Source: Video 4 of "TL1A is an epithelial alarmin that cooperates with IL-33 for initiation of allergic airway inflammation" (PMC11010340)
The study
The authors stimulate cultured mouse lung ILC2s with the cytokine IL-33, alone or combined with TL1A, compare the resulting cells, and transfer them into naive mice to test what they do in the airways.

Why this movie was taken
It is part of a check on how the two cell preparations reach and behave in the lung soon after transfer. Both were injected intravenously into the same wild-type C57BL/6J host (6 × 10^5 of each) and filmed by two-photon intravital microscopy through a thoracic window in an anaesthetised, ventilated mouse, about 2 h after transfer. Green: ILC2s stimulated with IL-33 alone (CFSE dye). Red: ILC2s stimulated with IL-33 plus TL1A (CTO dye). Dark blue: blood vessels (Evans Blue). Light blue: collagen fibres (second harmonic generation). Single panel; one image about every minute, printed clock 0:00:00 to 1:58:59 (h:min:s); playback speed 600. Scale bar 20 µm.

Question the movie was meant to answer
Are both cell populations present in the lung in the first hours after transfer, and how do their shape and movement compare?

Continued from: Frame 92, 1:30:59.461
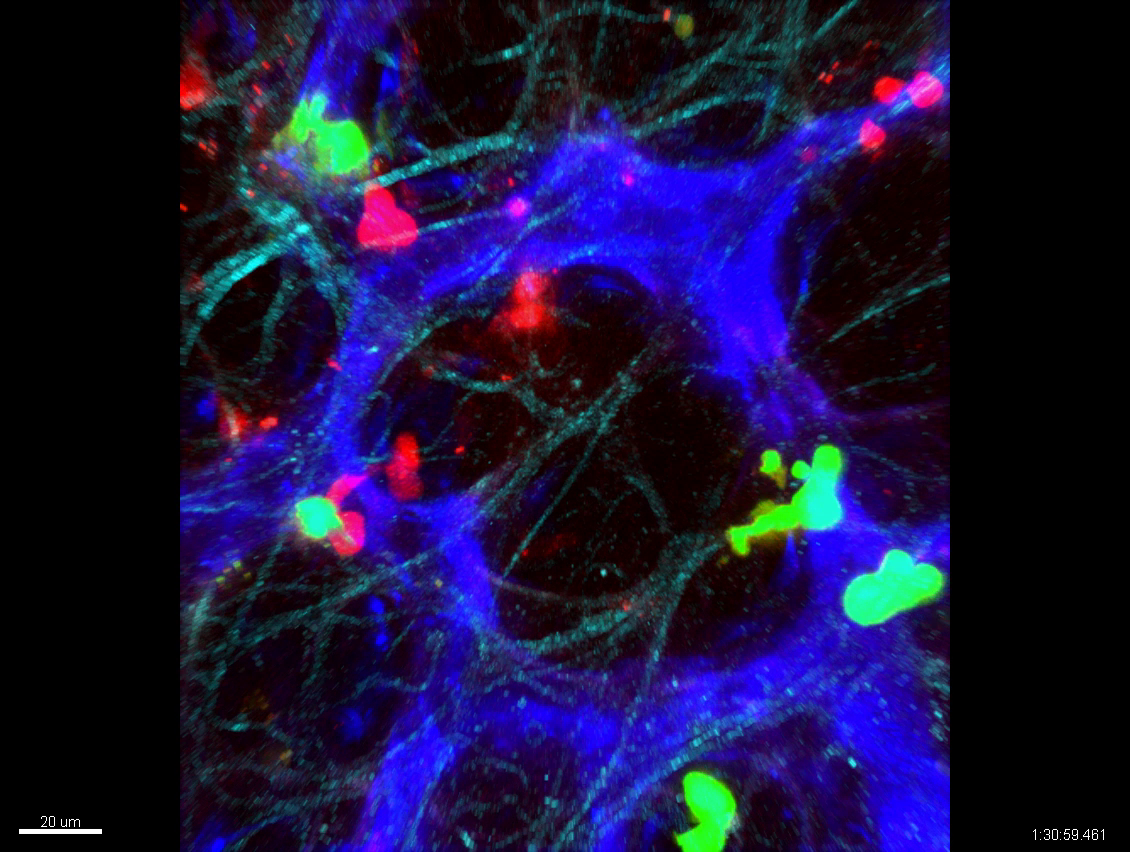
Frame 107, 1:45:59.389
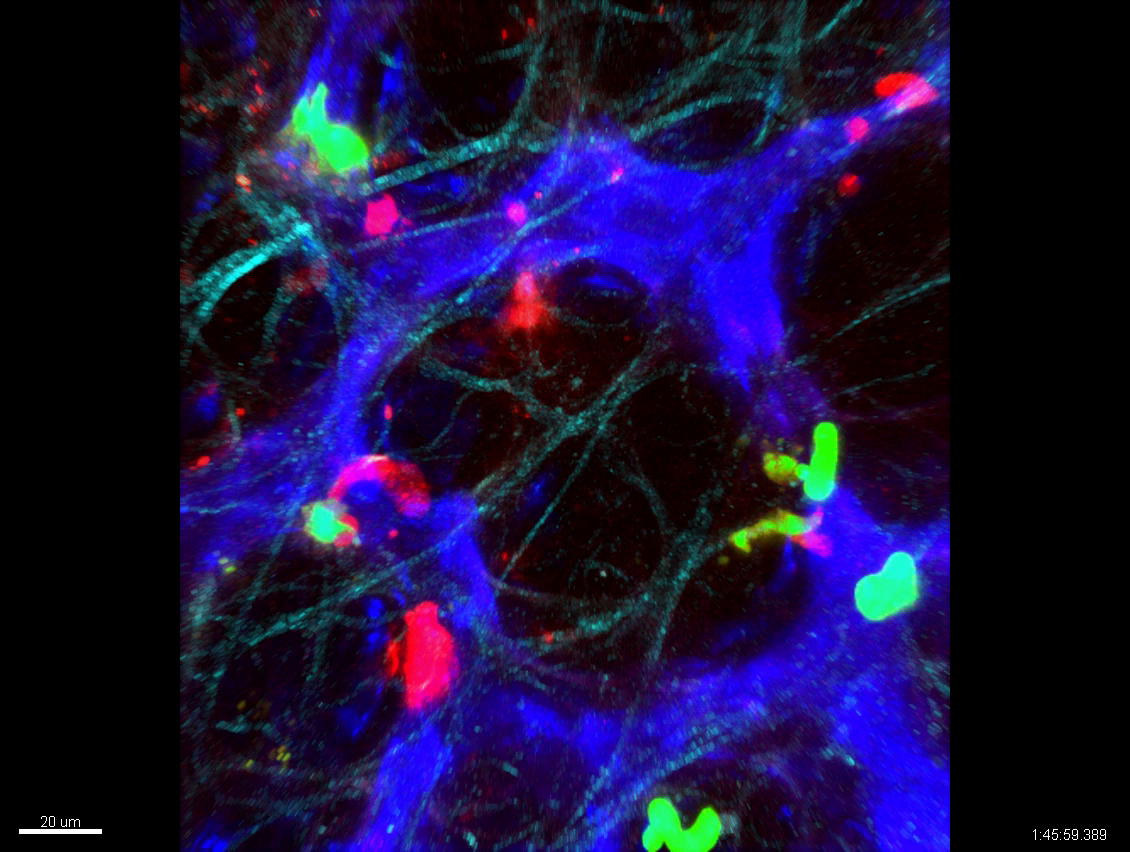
CTO-labelled cells reach both lodged IL-33-only sites, so IL-33 plus TL1A cells still travel late in the recording. From about 1:32 a large cell body emerges beside the shrinking IL-33-only neighbour. Between 1:38 and 1:41 it moves roughly 20 µm (about 7 µm/min), drawn into an hourglass as its two ends are joined across a collagen strand, then lodges; such a waist suggests squeezing through a tight passage. It is probably a new arrival from another depth, because the formerly mobile cell's curved body persists unchanged. That body appears joined to its bulb by 1:36, favouring a link too thin to see earlier, unless they merely overlap.

Another IL-33 plus TL1A cell enters from the margin by 1:38, travels about 15 µm in three minutes and disappears at the IL-33-only pair's rod, where from 1:44 CTO signal emerges on the far side, beside the ragged arm. It probably slips past above or below. The pair has separated into a smooth, bright rod and a dimming, ragged arm, so one member may survive while the other deteriorates.

The neighbouring IL-33-only cell extends an arm that looks cut off at 1:39–1:40 but is continuous again at 1:41, then compacts by 1:46. The IL-33 plus TL1A cell beside the collagen shrinks to about half its width, by contraction, fragment loss or movement in depth.

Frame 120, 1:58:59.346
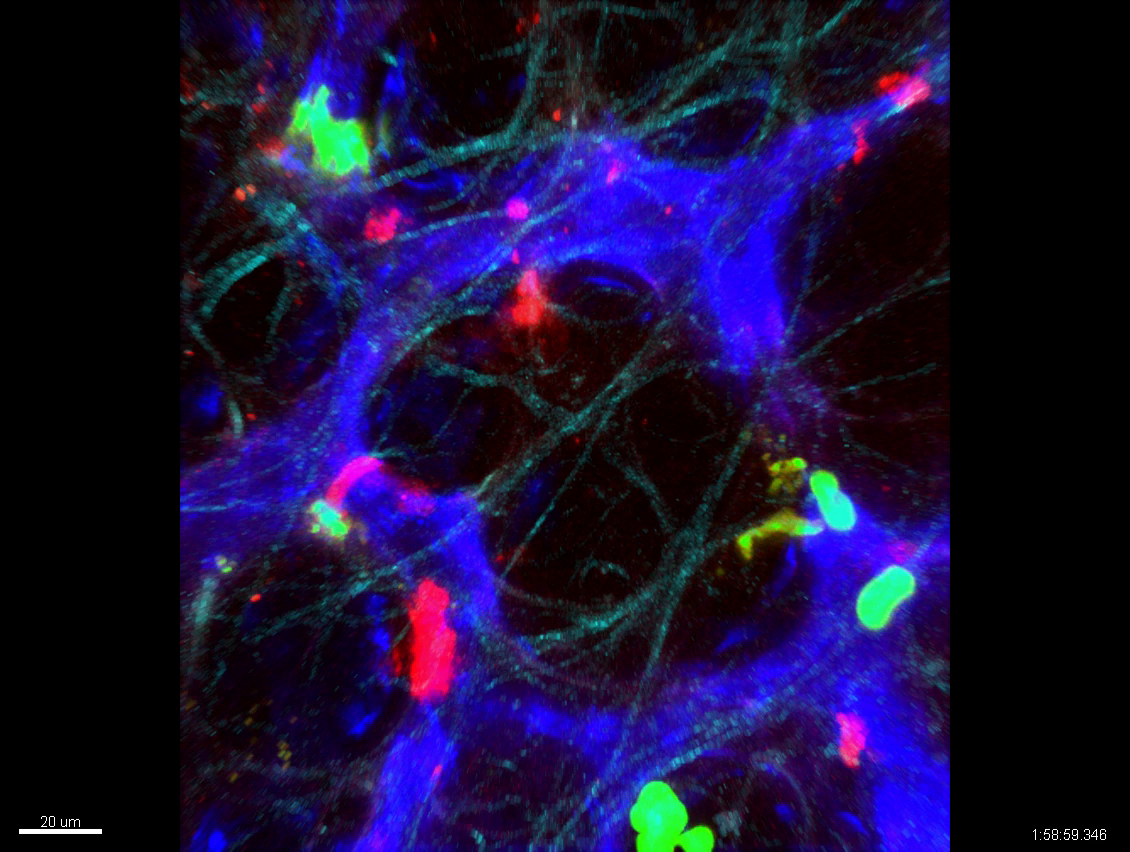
The IL-33 plus TL1A cells still include fast crawlers at the end of the recording. What appears to be the cell that disappeared at the IL-33-only pair lingers there until about 1:50, then leaves, so the visit was probably brief. It covers some 50 µm in nine minutes, mostly after 1:52, at roughly 6–10 µm/min. Its branched shape near 1:55 and its turns along the alveolar wall suit amoeboid crawling better than free flow.

The pair's rod-shaped member shortens into two lobes and shifts about 10 µm, so it remains active, while the ragged arm persists and adjacent debris breaks into granules, supporting deterioration. The next IL-33-only cell reshapes in place. The formerly mobile IL-33 plus TL1A cell thins to a faint arc, and its IL-33-only neighbour shrinks further.

Both populations therefore persist and change shape throughout. In this field the longest followed journeys belong to IL-33 plus TL1A cells, but many of those stay lodged, and too few cells are visible to establish a population difference.

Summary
Alveolar walls hold dense capillaries in a collagen mesh, where transferred ILC2s can lodge, probe, crawl or pass through. Both preparations were present at 0:00, and both kept reshaping, probably through actin protrusion and myosin retraction. Between 0:06 and 0:47, one IL-33 plus TL1A cell travelled along the vessel-rich wall at about 1.5–3 µm/min. It extended competing arms and drew its rear in after one front advanced, then slowed beside an IL-33-only cell by 1:01. The IL-33-only cells mostly stayed lodged, but two lurched 20 and 34 µm within a minute (0:06, 1:19), three others showed in single images (0:22, 0:31, 0:57), and a pair made a directed extension at 0:56–1:01. Cells of both populations then shed pieces or shrank: one IL-33-only cell lost half its area in a minute near 1:04, and the pair released a dye cloud at 1:27, probably by rupture. An IL-33 plus TL1A cell later visited that pair, then left after 1:50, covering about 50 µm in nine minutes. At 1:59, intact-looking cells of both types remained beside dim remnants.

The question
The movie clearly shows both populations in the lung from about 2 to 4 h after transfer: both labels mark cells at 0:00, 1:01 and 1:59. It answers the comparison only partly. IL-33-only cells were often compact or lobed, IL-33 plus TL1A cells more often elongated or branched, but shapes overlapped (0:00, 1:01, 1:31). The longest followed crawling journeys were IL-33 plus TL1A cells' (0:06–0:47; after 1:50), though others of that group stayed lodged. IL-33-only movement was rarer and more abrupt, as if by release into flow. One field, few cells, changing depth and uncertain identities prevent a population-level conclusion. Each preparation also carries its own dye, and in T cells the tracking dye alone alters measured speed (PMC4431811). Nor can overlap with Evans Blue show which cells had left the vessels.

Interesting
1. IL-33 plus TL1A cells repeatedly stop beside lodged IL-33-only cells (1:01, 1:31, about 1:46). This could reflect signalling, shared adhesive sites or narrow passages. Confidence in proximity is high, in interaction low. Compare visit durations with randomised positions, swap dyes, and check contact in three-dimensional stacks.

2. Cells of both populations fragment or shrink, and the area of each label falls by more than half between 0:00 and 1:59. Collagen signal also dims by about 40%, so some of this is probably optical. The sudden lobe loss at 1:04, the one-image CFSE cloud at 1:27 and the later mixed-channel granules point to rupture and debris, from transfer stress, laser damage or host attack. Confidence in breakup is high, in its cause low. Add annexin V and a phagocyte reporter, include single-dye controls, and lower laser power.

3. Evans Blue signal along the walls about doubles between 0:25 and 1:06 and then stays high, while collagen signal is steady over that period and the central air space stays dark. Capillary filling, leakage into the wall or added dye could explain it, and focus change alone fits poorly. Confidence in the increase is high, in a vascular response low. Test with a large dextran, an endothelial label, and a host given no cells.

